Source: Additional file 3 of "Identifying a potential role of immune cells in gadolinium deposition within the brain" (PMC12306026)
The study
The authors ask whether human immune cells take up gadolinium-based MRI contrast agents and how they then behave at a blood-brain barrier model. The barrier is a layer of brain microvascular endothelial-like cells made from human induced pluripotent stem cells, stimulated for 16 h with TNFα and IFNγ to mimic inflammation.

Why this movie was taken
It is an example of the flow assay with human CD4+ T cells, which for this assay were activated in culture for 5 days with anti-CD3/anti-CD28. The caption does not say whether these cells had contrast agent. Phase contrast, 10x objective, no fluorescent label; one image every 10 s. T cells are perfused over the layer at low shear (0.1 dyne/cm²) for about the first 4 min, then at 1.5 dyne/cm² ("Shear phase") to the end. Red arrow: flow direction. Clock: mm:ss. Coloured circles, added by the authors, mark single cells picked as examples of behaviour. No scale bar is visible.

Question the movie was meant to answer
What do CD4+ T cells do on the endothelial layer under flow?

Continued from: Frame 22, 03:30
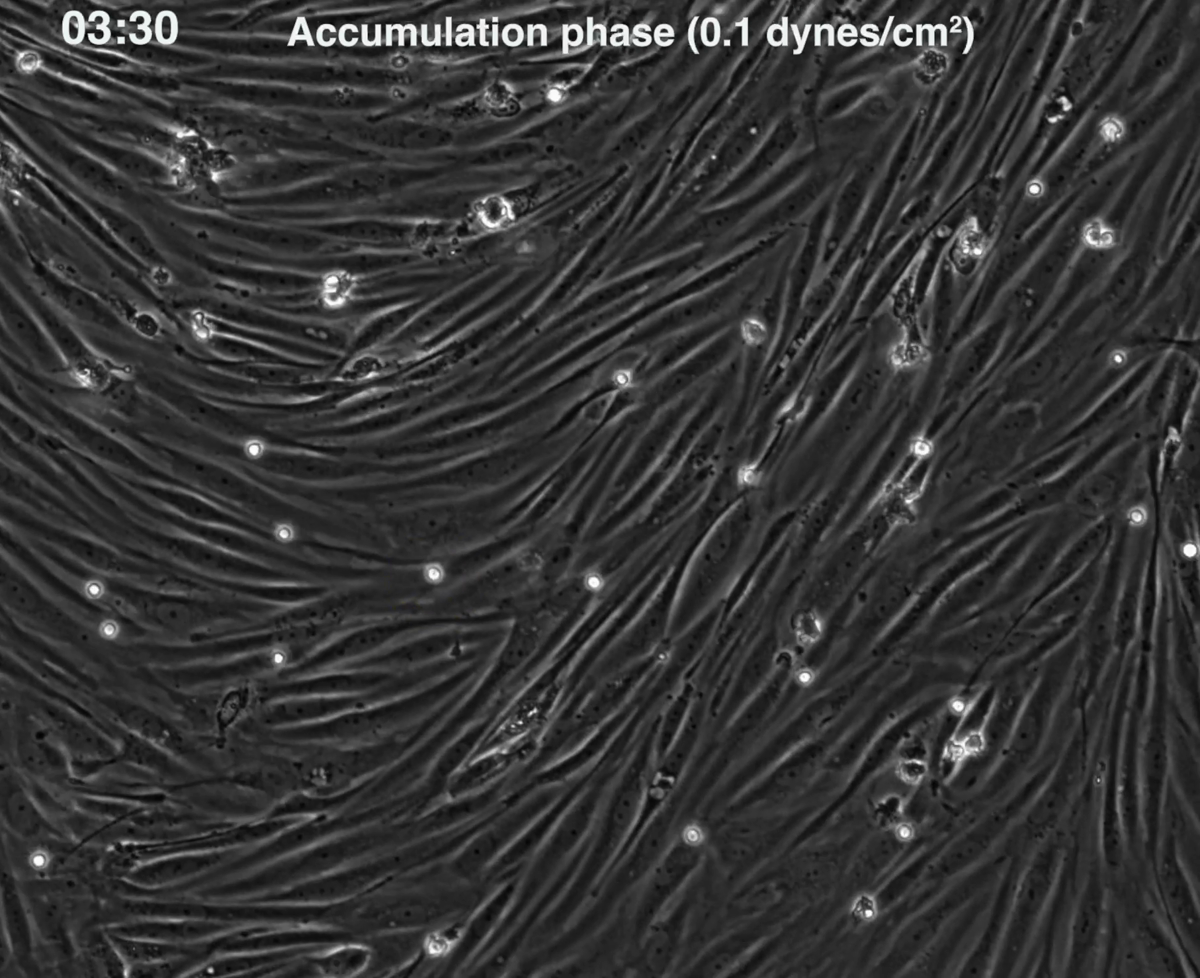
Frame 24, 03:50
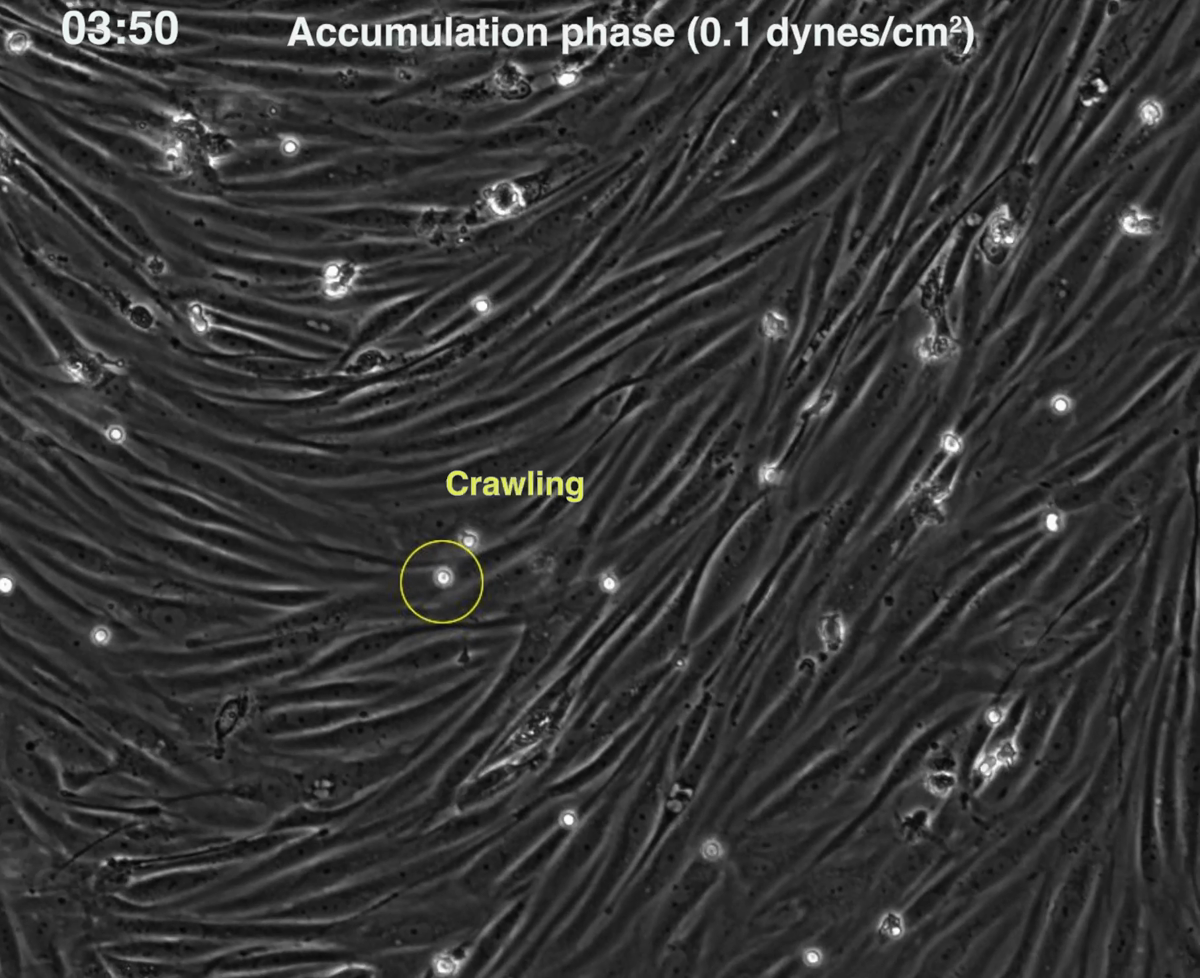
T cell binding is being sorted: a minority keep their grip on the endothelium while many others leave or fail to bind. The cells held over the left-hand and lower central spindles, and two more over the central spindles, keep their places through 03:50, as does the one at the tip of a granular cluster. Their persistence fits firm integrin-mediated arrest. A passing cell touches one central cell at 03:40 and is gone by 03:50 without dislodging it, so at least this bond survives a light contact.

The authors circle the other central cell as "Crawling", but after allowing for the enlargement it has not clearly moved and is still round and bright. The label probably anticipates later behaviour; polarization should come first.

The irregular cell beside the small dark body is now more elongated, and the touching pair farther right has become more uneven, consistent with spreading. Fewer round cells lie near the wall, perhaps because delivery is falling. The endothelium shows no gaps.

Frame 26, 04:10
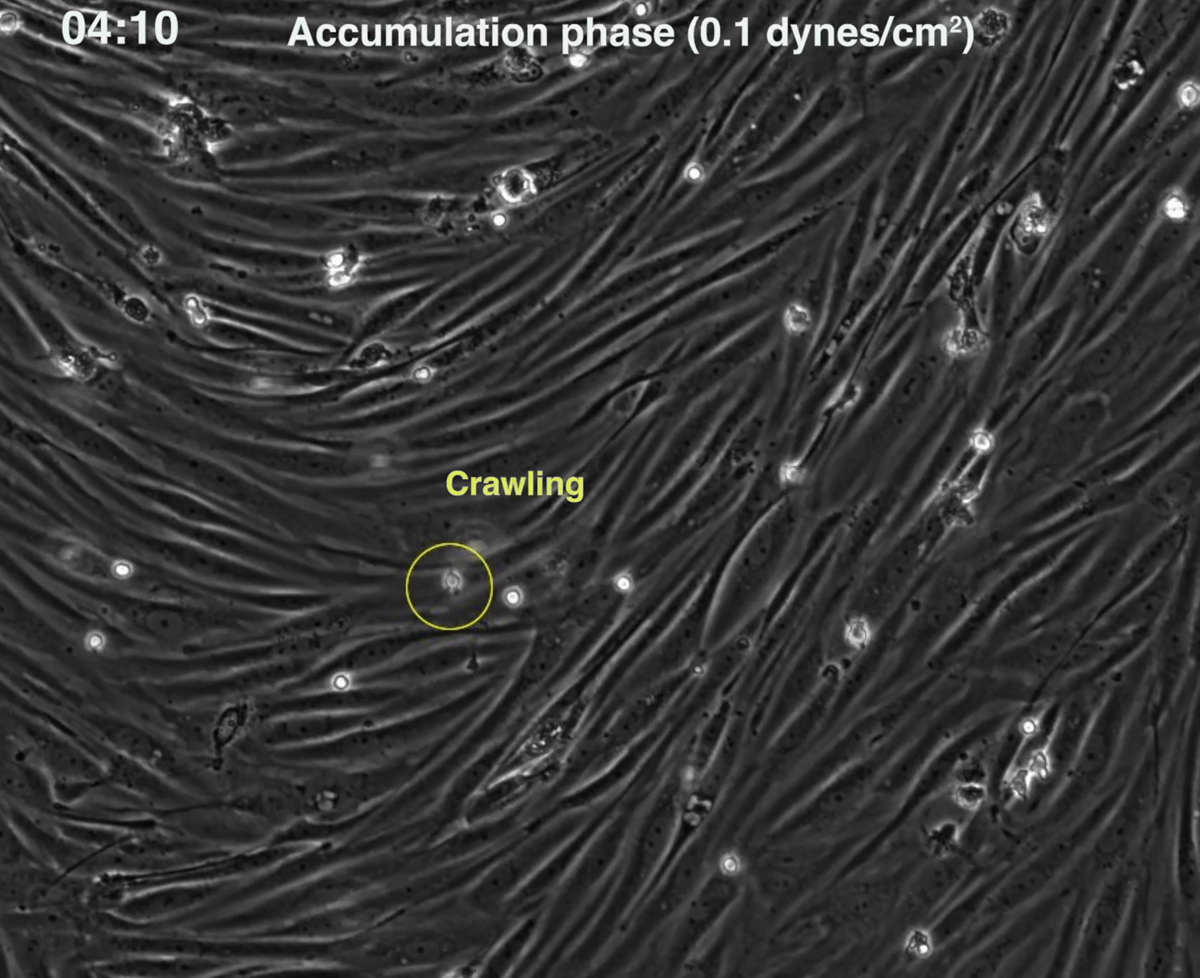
The circled T cell is now probably spreading on the endothelium. It was bright and compact at 03:50, duller by 04:00, and irregular in outline by 04:10, while the nearby held cell stays round and bright, so a focus change is an unlikely cause. LFA-1–ICAM-1 adhesion and actin remodelling would flatten a cell this way, widening its grip before polarization. It has not visibly left its place, so crawling remains a prediction.

Shape changes in other bound cells reverse. The cell beside the small dark body, elongated through 04:00, becomes rounder and brighter by 04:10. The touching pair farther right seems to gain a round cell at 04:00, then looks compact. My earlier reading of steady spreading in these cells was therefore too simple; transient protrusion or regrouping fits better.

The cells over the left-hand spindles and at the granular cluster's tip still hold. New round and blurred cells show that delivery continues under weak flow, and the endothelium shows no gaps.

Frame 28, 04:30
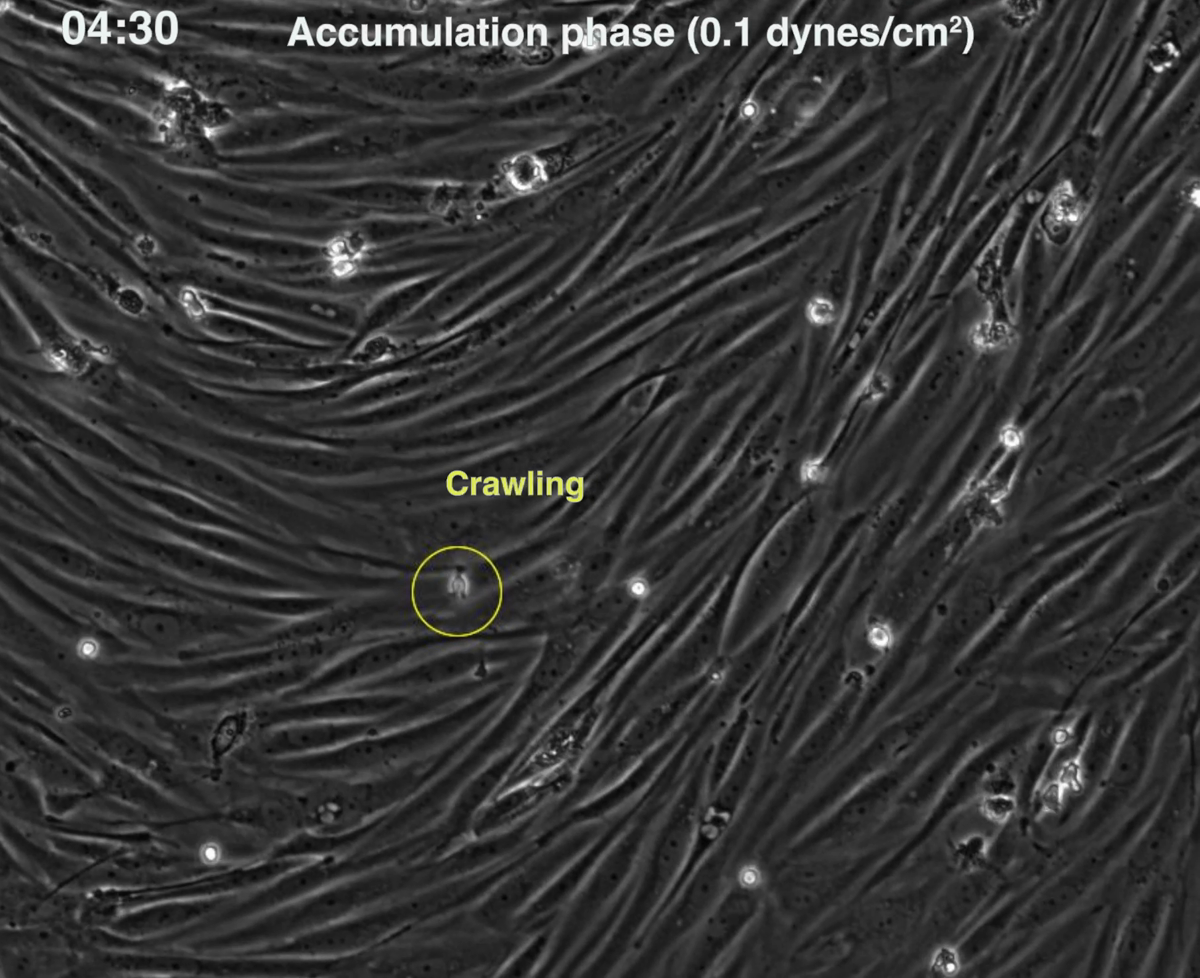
The circled T cell is flattening further on the endothelium, while the loose cells around it thin out. Its outline, irregular at 04:10, is duller, lobed and somewhat elongated by 04:30, but it has not left its place once the enlargement is allowed for. LFA-1–ICAM-1 adhesion and actin protrusion probably drive this change; it may be polarizing, but crawling is still not shown for this cell.

Other bound cells behave differently. Those over the left-hand, lower central and central spindles hold while still round, the one beside the small dark body stays compact, and the one at the tip of the granular cluster stays bright. The surviving cell of the earlier central pair is further along: it lay drawn out along the neighbouring spindle cell, and by 04:30 gathers at its upstream end into a darker, lobed body. It has shifted by less than half a diameter, so this is probably polarization before crawling.

Two round cells appear at 04:20, one of them touching the cell beside the dark body, and both are gone by 04:30. With fewer such transient cells near the wall, delivery is probably ending, leaving a population enriched in firmly bound cells. The shear rise has not yet come, so their grip is untested, and the endothelium shows no gaps.

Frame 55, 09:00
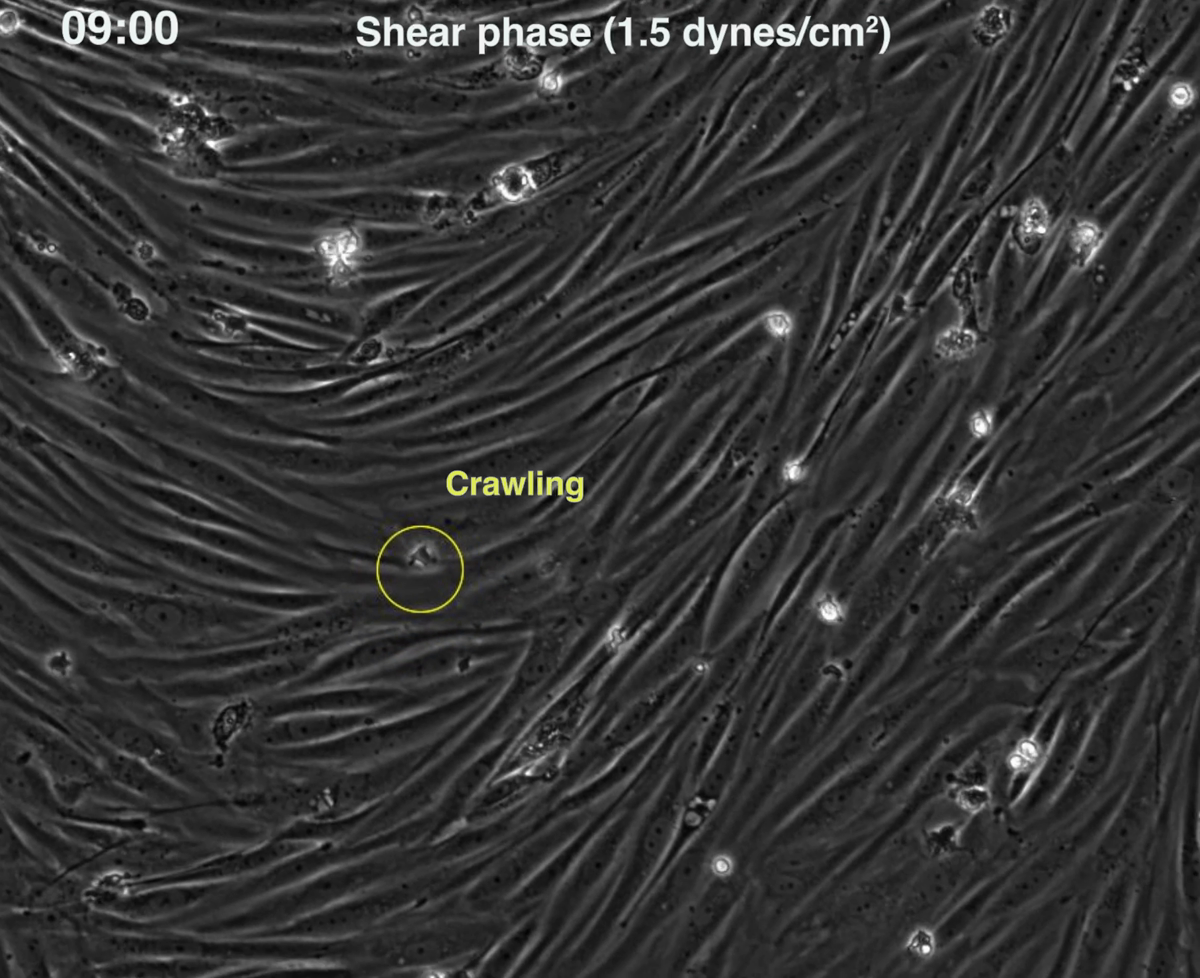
The shear rise at 05:00 has tested the T cell bonds, and most hold. Of ten cells that I could follow and that had held since 03:10 or earlier, nine stay through roughly 15-fold higher drag, as strengthened integrin adhesion would allow. One small round cell beside a granular cluster is gone between 05:00 and 05:10. The round cell over the left-hand spindles slides about one diameter downstream by 06:20, so its bonds yield a little before they hold.

Crawling is now visible, so the "Crawling" label is justified. The circled cell moves about two diameters downstream until 07:30, then turns across the flow and starts back upstream, changing outline throughout. The surviving cell of the central pair, now dark, advances about five diameters along the spindle cells, against the flow. A nearby central cell polarizes from about 06:00 and moves about two diameters, mostly across the flow. Movement against drag needs active, actin-driven migration; in other work CD4+ T cells crawl upstream on ICAM-1 and downstream on VCAM-1 alone (PMC6527389).

The lower central cell stays round and nearly still, so commitment differs between cells. The darkened cell may have flattened or slipped beneath the endothelium; without a clear crossing step, I would not call it diapedesis. No gaps are visible.

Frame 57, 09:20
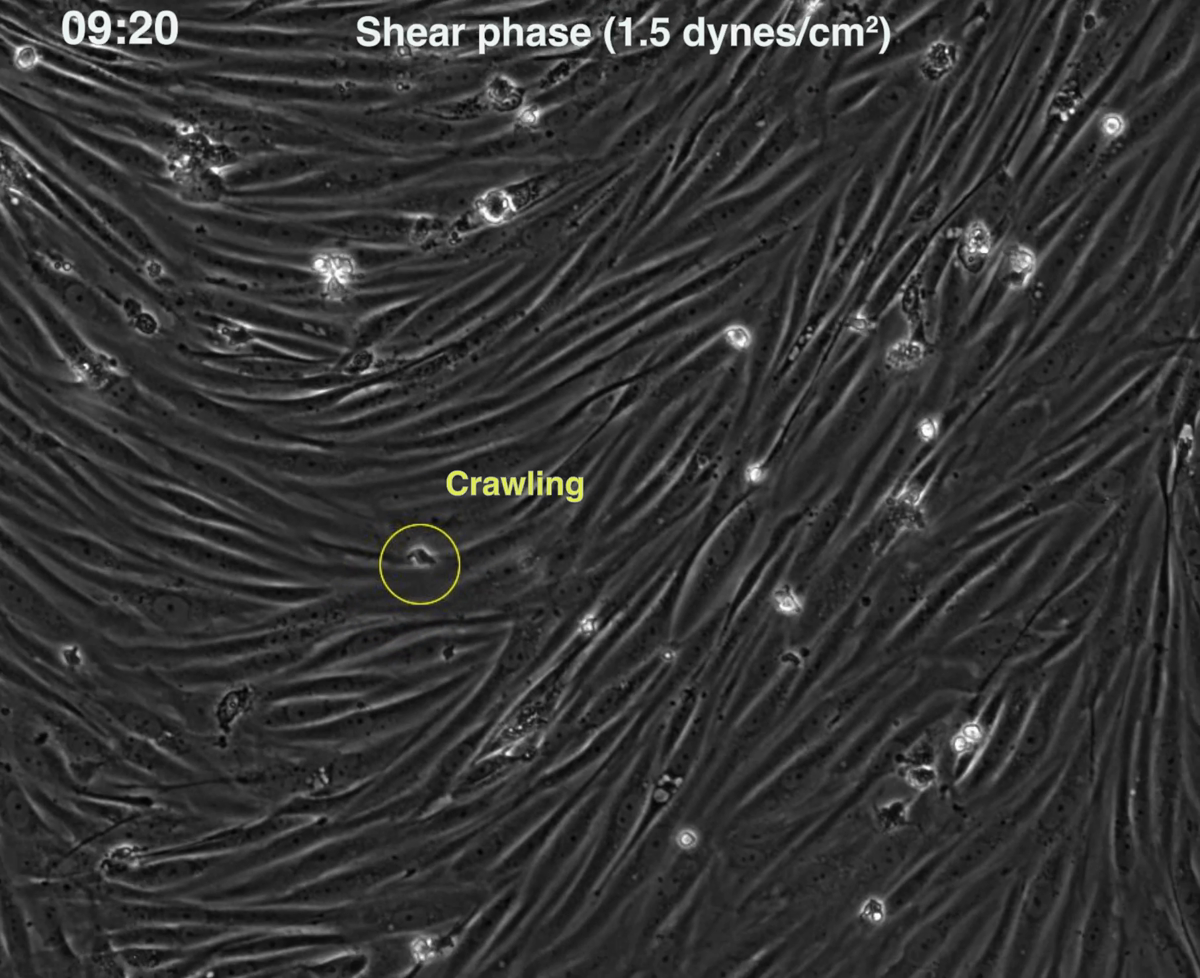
T cell migration continues slowly and in bursts under the higher shear. The view now widens, but relative to the endothelium the circled cell advances upstream by about half its diameter in 20 s. Its outline changes from three-lobed to lower and more elongated, as expected if actin-driven protrusion forms new LFA-1–ICAM-1 contacts while older ones release. A step this short could also be partly a shape change.

Other T cells remodel without travelling. The cell that landed near the small dark body, bright and compact at 09:00, becomes angular by 09:10 and duller with small protrusions by 09:20, yet keeps its place. It is probably spreading or probing the surface, so adhesion and protrusion need not produce net movement. The dark, curved body beside it has not moved since before the T cells arrived, so it belongs to the layer and is not a crossing T cell.

Several round cells remain fixed, and I see no clear detachment among the cells I can follow, which fits bonds already selected by the shear rise. The endothelium shows no visible gaps.

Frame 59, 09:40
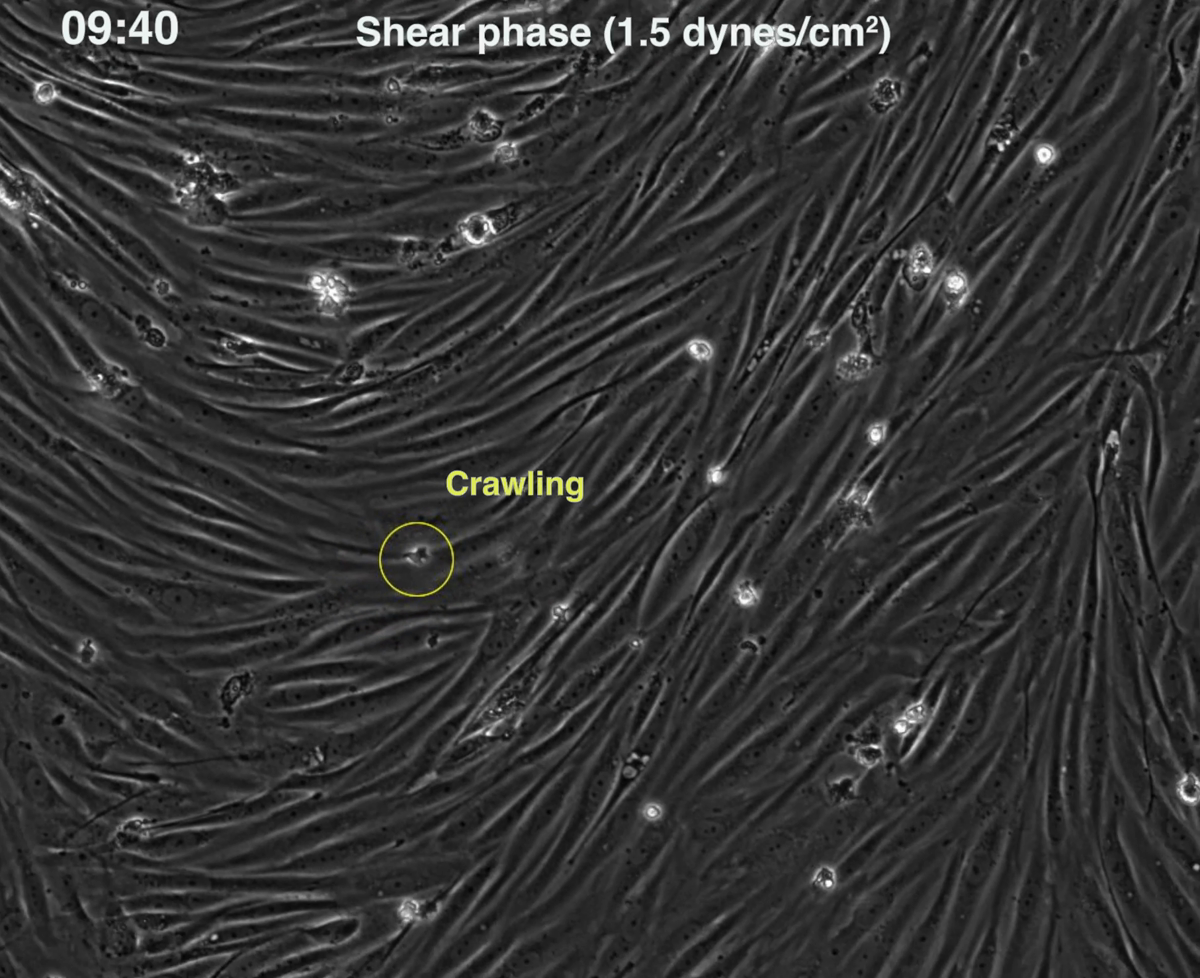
T cells continue to remodel their grip on the endothelium more than they travel. Against the spindle cells beneath it, the circled cell advances only about a third of its diameter in 20 s, again upstream. It lies low and elongated at 09:30, then gathers into a compact body with a pointed end by 09:40. Repeated extension and retraction, probably actin-driven with LFA-1–ICAM-1 contacts forming and releasing, fits slow crawling, though shape change accounts for some of the step.

The angular central-right cell is rounder again, with small projections around its edge, and has not moved. This favours surface probing over the progressive spreading I considered at 09:20. The touching pair lengthens along the adjacent spindles, while a bright cell beside an upper granular body dulls and shifts slightly, probably flattening.

Other round cells stay fixed under the higher shear. No T cell that I can follow shows a crossing step, and the endothelium has no visible gaps.

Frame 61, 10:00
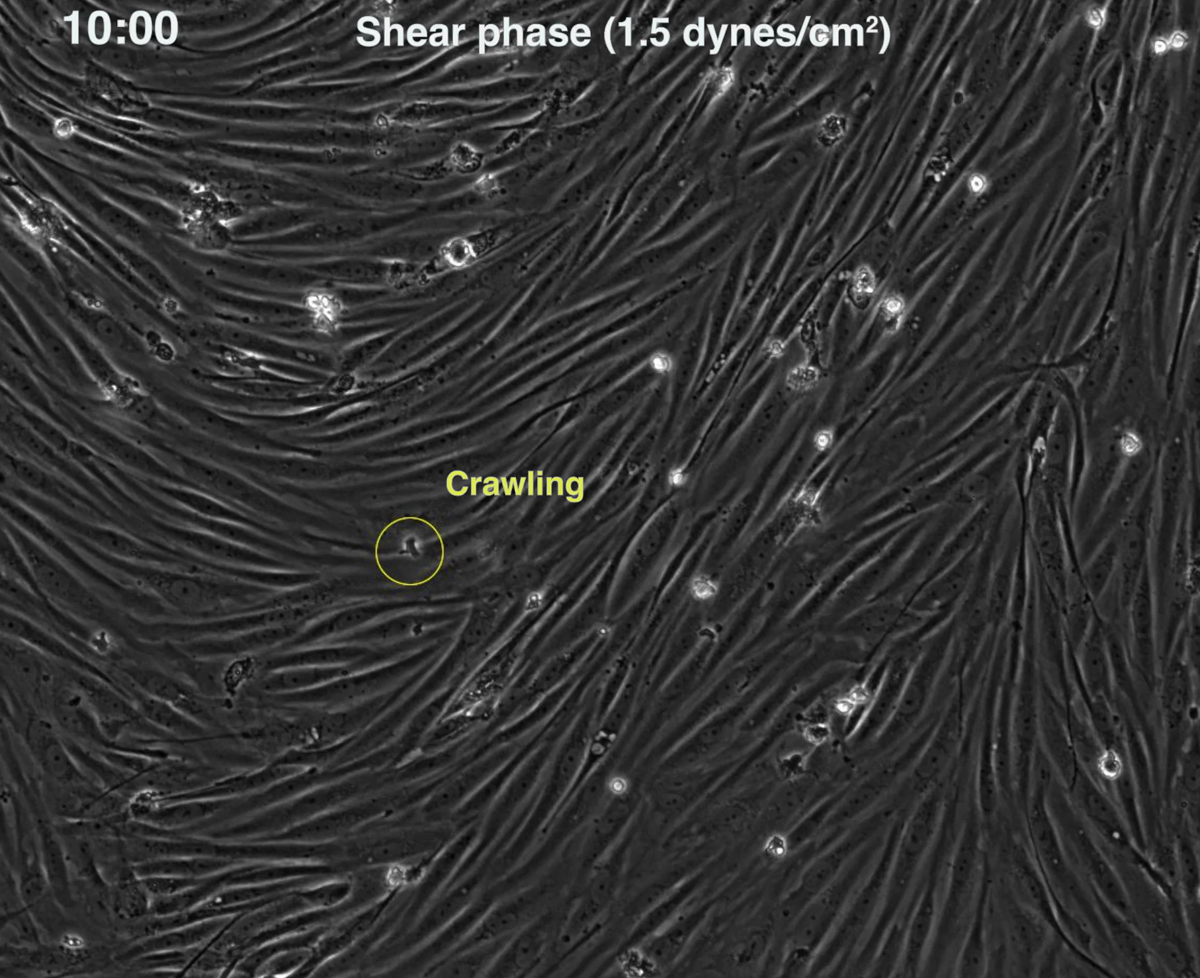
T cell movement remains limited to a few cells, while most stay anchored against the shear. Relative to the spindle cells beneath it, the circled cell advances about another third of its diameter. Its compact, pointed body is rounder at 09:50, then darker and upright with a small side projection by 10:00. Repeated small advances against the flow make net crawling more likely than shape change alone, probably through actin protrusion with turnover of LFA-1–ICAM-1 contacts.

A second cell also advances: the T cell that had darkened and travelled along the central spindles. Lying low beside a granular body, it moves about half its diameter farther upstream and becomes rounder and brighter. Its darkening is therefore reversible, so it had probably flattened on top of the layer and had not crossed.

The angular central-right cell broadens and grows more ragged without travelling, continuing to probe. No crossing step is visible and I see no clear detachment; the extra cells at the margins come from the widening view, not new capture.

